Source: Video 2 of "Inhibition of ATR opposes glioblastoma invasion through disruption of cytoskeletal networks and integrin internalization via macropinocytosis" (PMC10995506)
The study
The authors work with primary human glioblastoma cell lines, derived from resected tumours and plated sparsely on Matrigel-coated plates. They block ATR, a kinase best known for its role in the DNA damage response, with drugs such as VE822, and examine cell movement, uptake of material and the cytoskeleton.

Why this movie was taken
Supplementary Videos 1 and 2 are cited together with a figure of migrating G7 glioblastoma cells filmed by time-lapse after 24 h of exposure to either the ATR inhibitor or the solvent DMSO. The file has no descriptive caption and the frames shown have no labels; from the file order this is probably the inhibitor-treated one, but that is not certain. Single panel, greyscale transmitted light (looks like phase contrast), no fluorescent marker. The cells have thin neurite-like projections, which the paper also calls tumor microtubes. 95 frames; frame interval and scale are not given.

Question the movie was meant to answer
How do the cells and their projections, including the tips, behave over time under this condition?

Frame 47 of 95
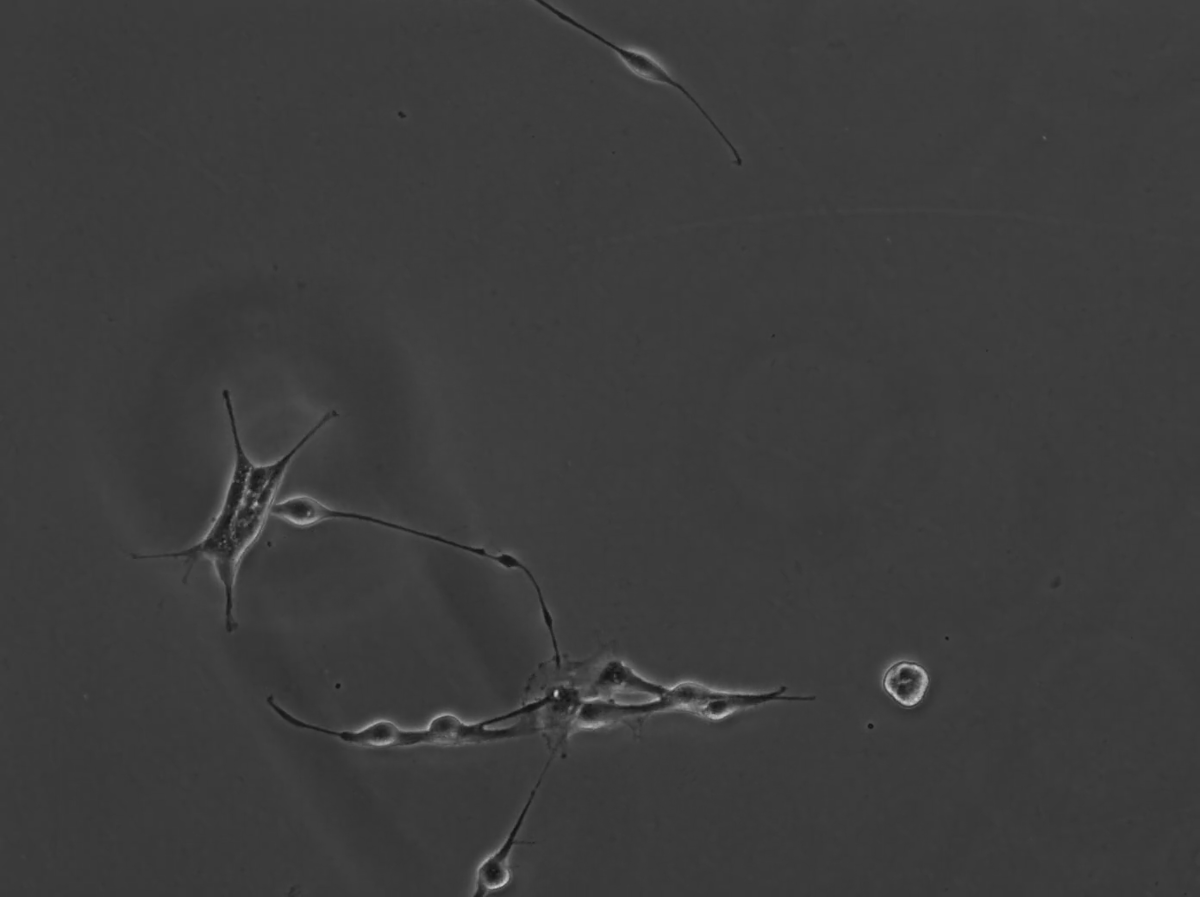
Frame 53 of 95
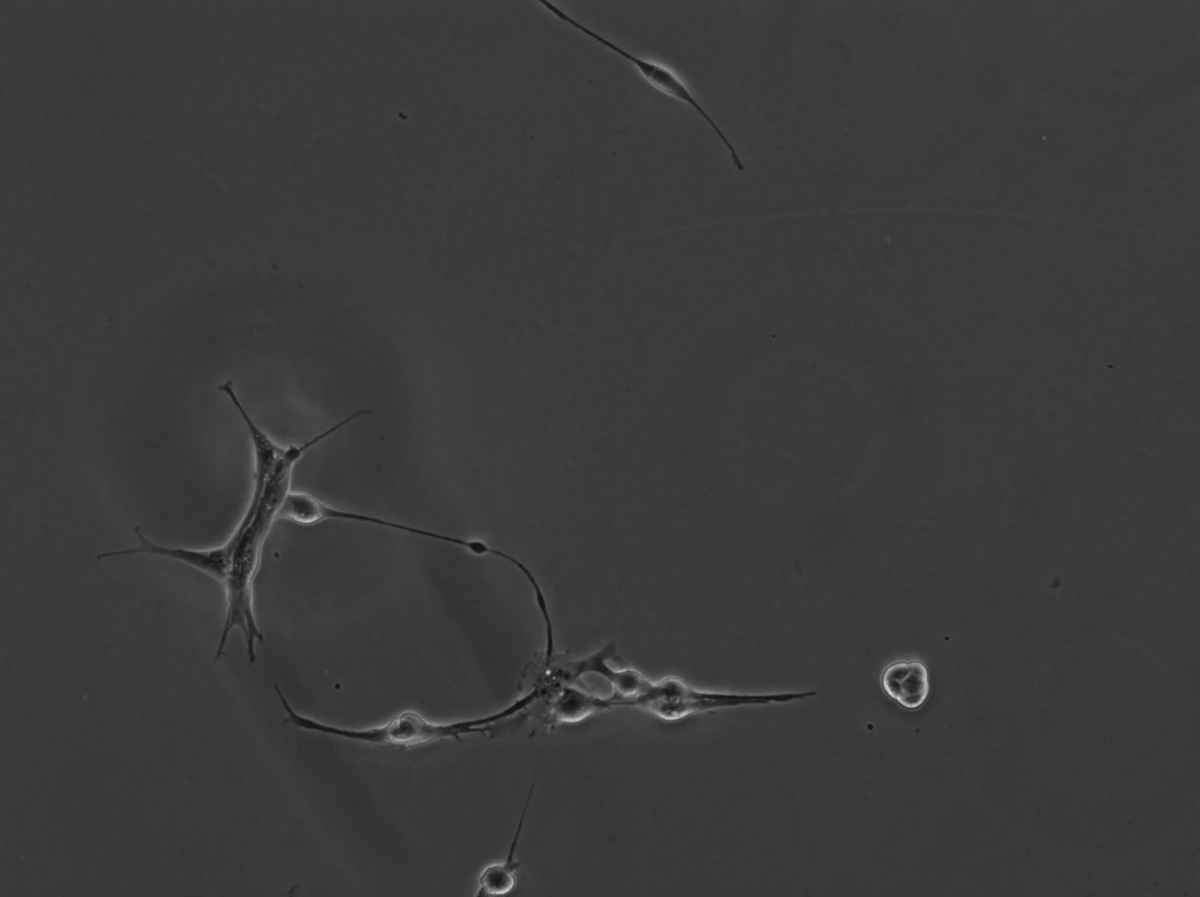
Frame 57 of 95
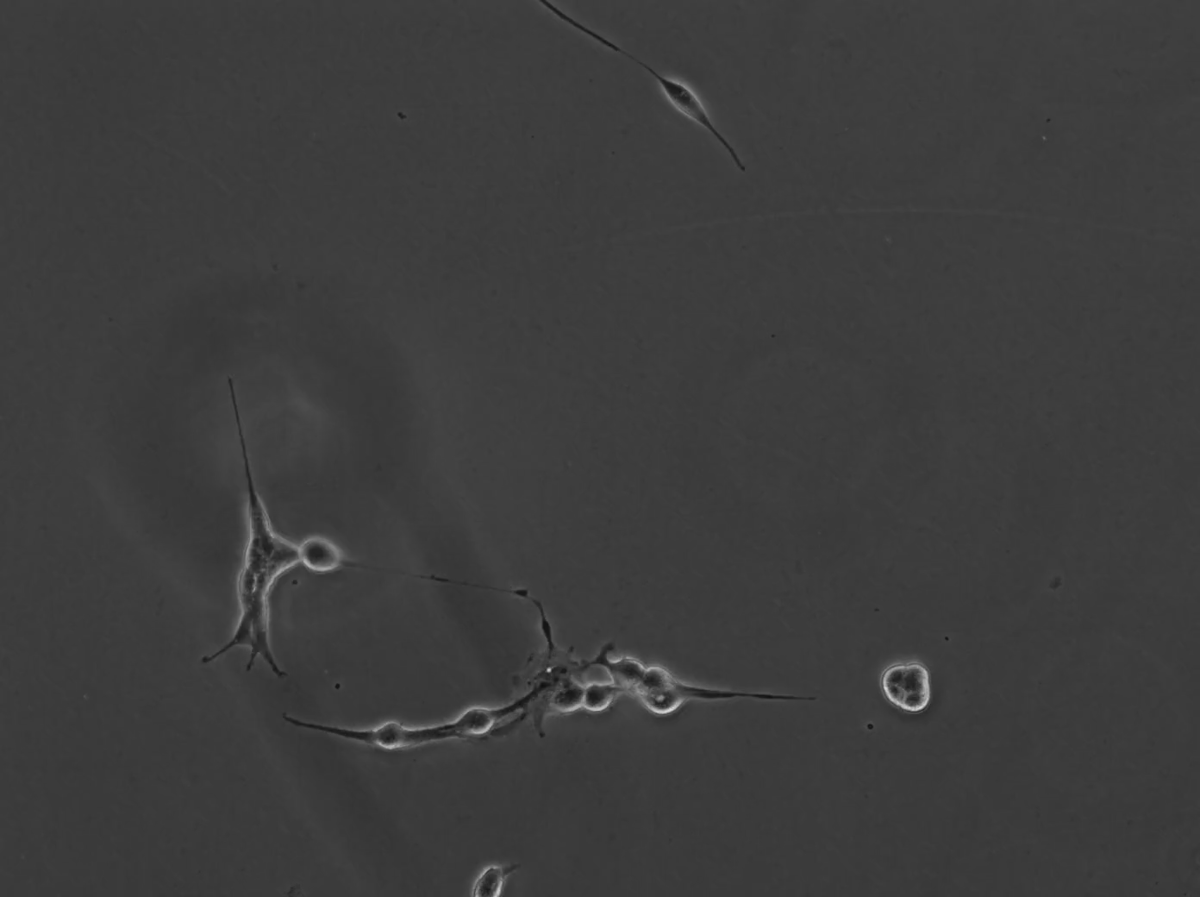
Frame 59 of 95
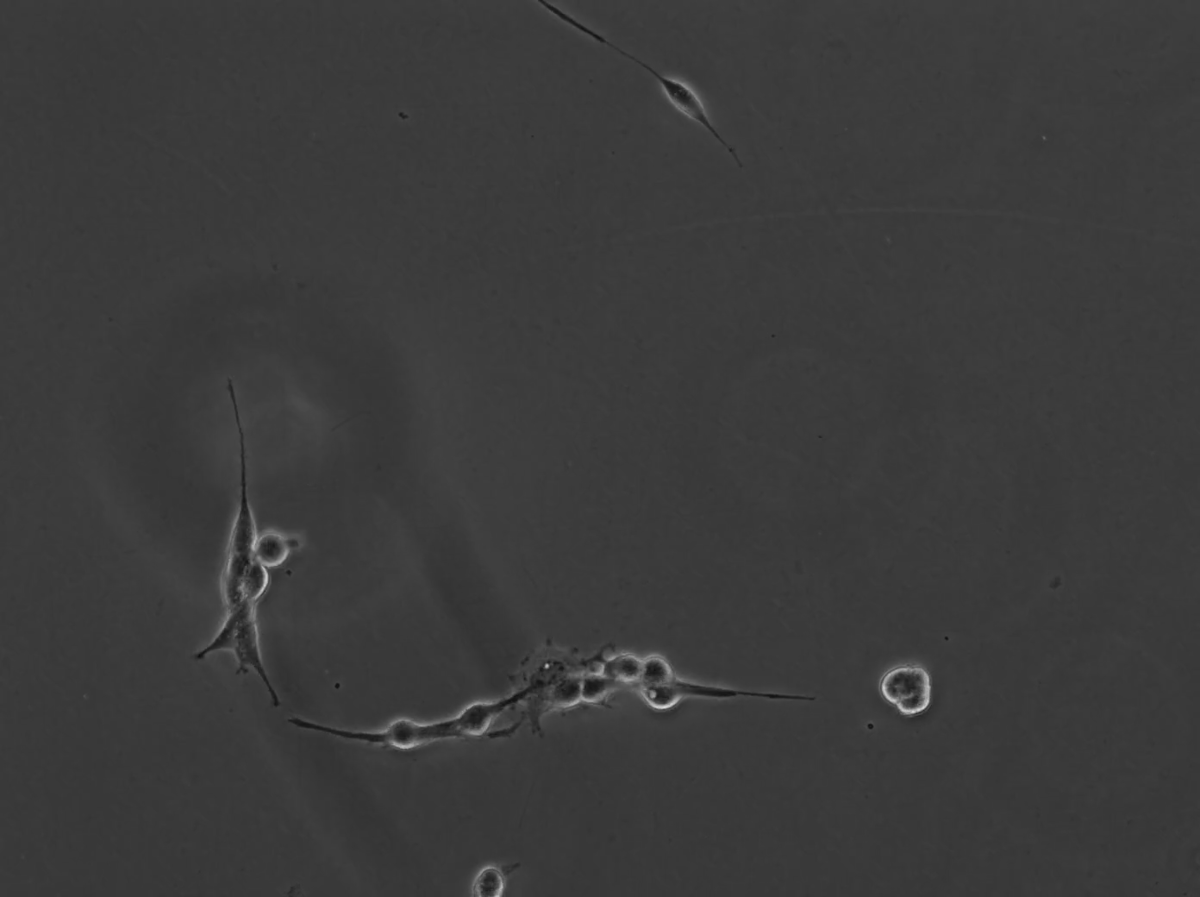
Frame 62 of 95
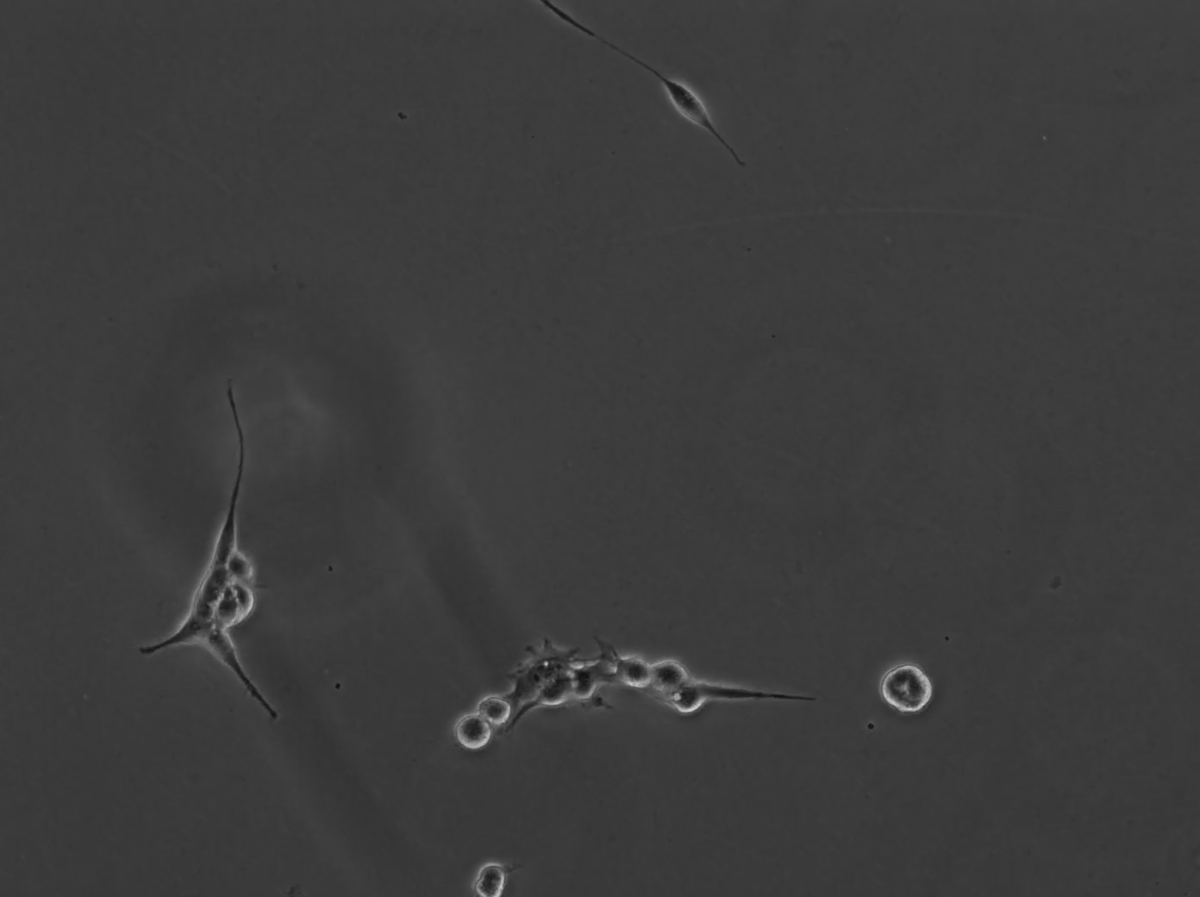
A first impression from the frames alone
One tip anchor appears to hold the same spot for about 40 frames while nearly every other arm turns over. Seen: the upper tip is at nearly the same place in every sampled frame from about 41 to 81, while the group drops its side arm, forks its foot, takes in the traveller and moves its mass far away. The shaft stretches, swings and empties of its cell body, yet the tip remains, thickened, until sudden loss by frame 84. Elsewhere in the field many arms collapse or slip. Inference: adhesion lifetime differs strongly between tips of the same group, so a single average stability would hide two kinds of tip. A mature integrin adhesion, a sticky patch of matrix or local debris could explain it. The loss after the body has left suggests that support from the body may be needed, but this is one case.

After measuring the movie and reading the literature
One arm tip holds while its neighbours turn over
In a moving group of brain-tumour cells, one arm kept its tip within a small patch for roughly 11 hours, far longer than the group's other tracked arms, before it was lost within one frame, but tips in the other, probably untreated, movie held as long or longer, so two kinds of tip are not shown.

Glioblastoma cells move by putting out thin arms whose tips grip the matrix. The reader saw one tip of a star-shaped group hold its place for about 40 frames while the group left, and proposed two kinds of tip.

What went against this comes first. The tip did not keep one spot: it crept about 30 px outward to frame 69 and slipped about 26 px back, changing shape on the way. Elsewhere in the field another arm ended at one place for about 30 frames and a third for 28 frames to the end of the film. In Video S1, which matches the upper, presumably DMSO, row of Fig. 4A, 4 of 174 tracks, checked by eye, held for 55 to 83 frames. Over the whole field a single rate of loss would give such a hold with a chance of 0.30 to 0.81.

What remains is the contrast inside the group. Of 17 tracks in its region this tip held 44 frames within 20 px, and the next best 15. A single rate of loss fits that poorly, with a chance of 0.017 at the main setting and up to 0.11 at others. Tracking gaps shorten the other arms, the tip was chosen for being long, and it is one group, so unequal holds are supported here, but two classes of tip are not tested. That needs hand-curated survival curves from many fields and an adhesion marker.

The stretching is the other solid part. The distance from tip to nearest cell body rose from about 40 to 175 px before loss, while the four S1 arms stayed short. Frames 57-60 are the 0-45 min panels of Fig. 4A, so a frame is 15 min and the hold about 11 h. Loss came between 81 and 82, leaving a free thread and a body stub; release of the tip and rupture of the shaft cannot be told apart. The body had been over 100 px away for some 21 frames, so loss did not follow at once from its leaving.

The paper describes held tips, lengthening and breakage under ATR inhibition and uses this movie as its example, though its arrows mark another arm. S1 shows that long holding alone is not specific to the drug, but gives no control for an arm under pull. Figures 2, 3, 4, 6 and S4 plot no tip lifetimes. Unequal branch lifetimes are known in neurons (PMC8714070). This is a measured new example of that kind in tumour cells.

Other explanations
(1) Two kinds of tip. Tests needed: hand-curated tip survival with censoring, and adhesion staining; neither could be done properly here. For: within the star group a single loss rate gives a chance of only 0.017 that any of 17 tracks reaches 44 frames (0.02-0.11 over most other linking and cut-off settings; 0.0001-0.02 if the tip is left out of the fit); in S1 two rates fit better than one (AIC 1057 v 1072, and 438 v 446 from >=10 frames); in the whole main movie the gain is slight (338.7 v 341.7; 126.1 v 127.0). Against: over the whole field the same chance is 0.30-0.81, and in S1 >=0.92; broken and halo tracks make a false short class; the tip was picked because it was long. About 15%.
(2) The ATR-inhibitor release defect the paper proposes. For: held tip, lengthening, sudden loss. Against: holding as such is as long in S1. But the 4 S1 arms were not pulled out, so release under pull has no control here. About 35% that it contributes.
(3) Sticky patch or debris: nothing visible at the site before or after, and the tip wandered about 30 px; an invisible patch is not excluded. About 7%.
(4) Drift or replaced tip: drift <=1 px, one track, though looser linking breaks it at 65-69 where images show one arm. Under 3%.
(5) The tip needs support from the body: the body was already over 100 px away from frame 60, some 21 frames before loss, which speaks against immediate need; cannot tell.

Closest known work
Nearest: PMC8714070 (opened, passages): hippocampal neuron branches in phase contrast, 10-min intervals, 24 h; lifetimes differ widely, 40% outlast the film, and stability follows the precursor structure. Same: unequal lifetimes among arms of similar cells, handled with survival analysis. Different: neurons, branches not tip anchors. 
PMC10995506 (source, passages): same movie; held tips, lengthening and breakage under ATRi; no comparison between tips of one group. 
PMC3705140 (opened, passages): NG108-15 growth cones retract or collapse with the centre held, attributed to engaged adhesions; different cells. 
PMC9103681 (opened, passages): long-lived glioblastoma microtubes, ROCK in trailing-edge detachment; no tip tracking in the passages read. 
PMC12916726 (opened, passages): stable ultra-long glioblastoma fibres; no tip lifetimes in the passages read. 
PMC6345402 (not opened, search only). 
Left as new: one measured example, in glioblastoma, of 44 frames against at most 15 in one group.

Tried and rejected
A first skeleton-endpoint detector missed forked and faint tips, including this one at frame 48; replaced by geodesic tip maxima that find it. Tracks rejected on inspection: (970,281) in S1, a faint static spot, and (825,703) before frame 31, an arm touching the round cell. My first draft called the tip 'not unusual' from whole-field counts; counting within its own group (1 of 17) went against that, so it is withdrawn. No drug-versus-control lifetime claim: one field each, different density, tracks cut by movie ends. Not run: hand-curated survival of all tips, and any adhesion marker.

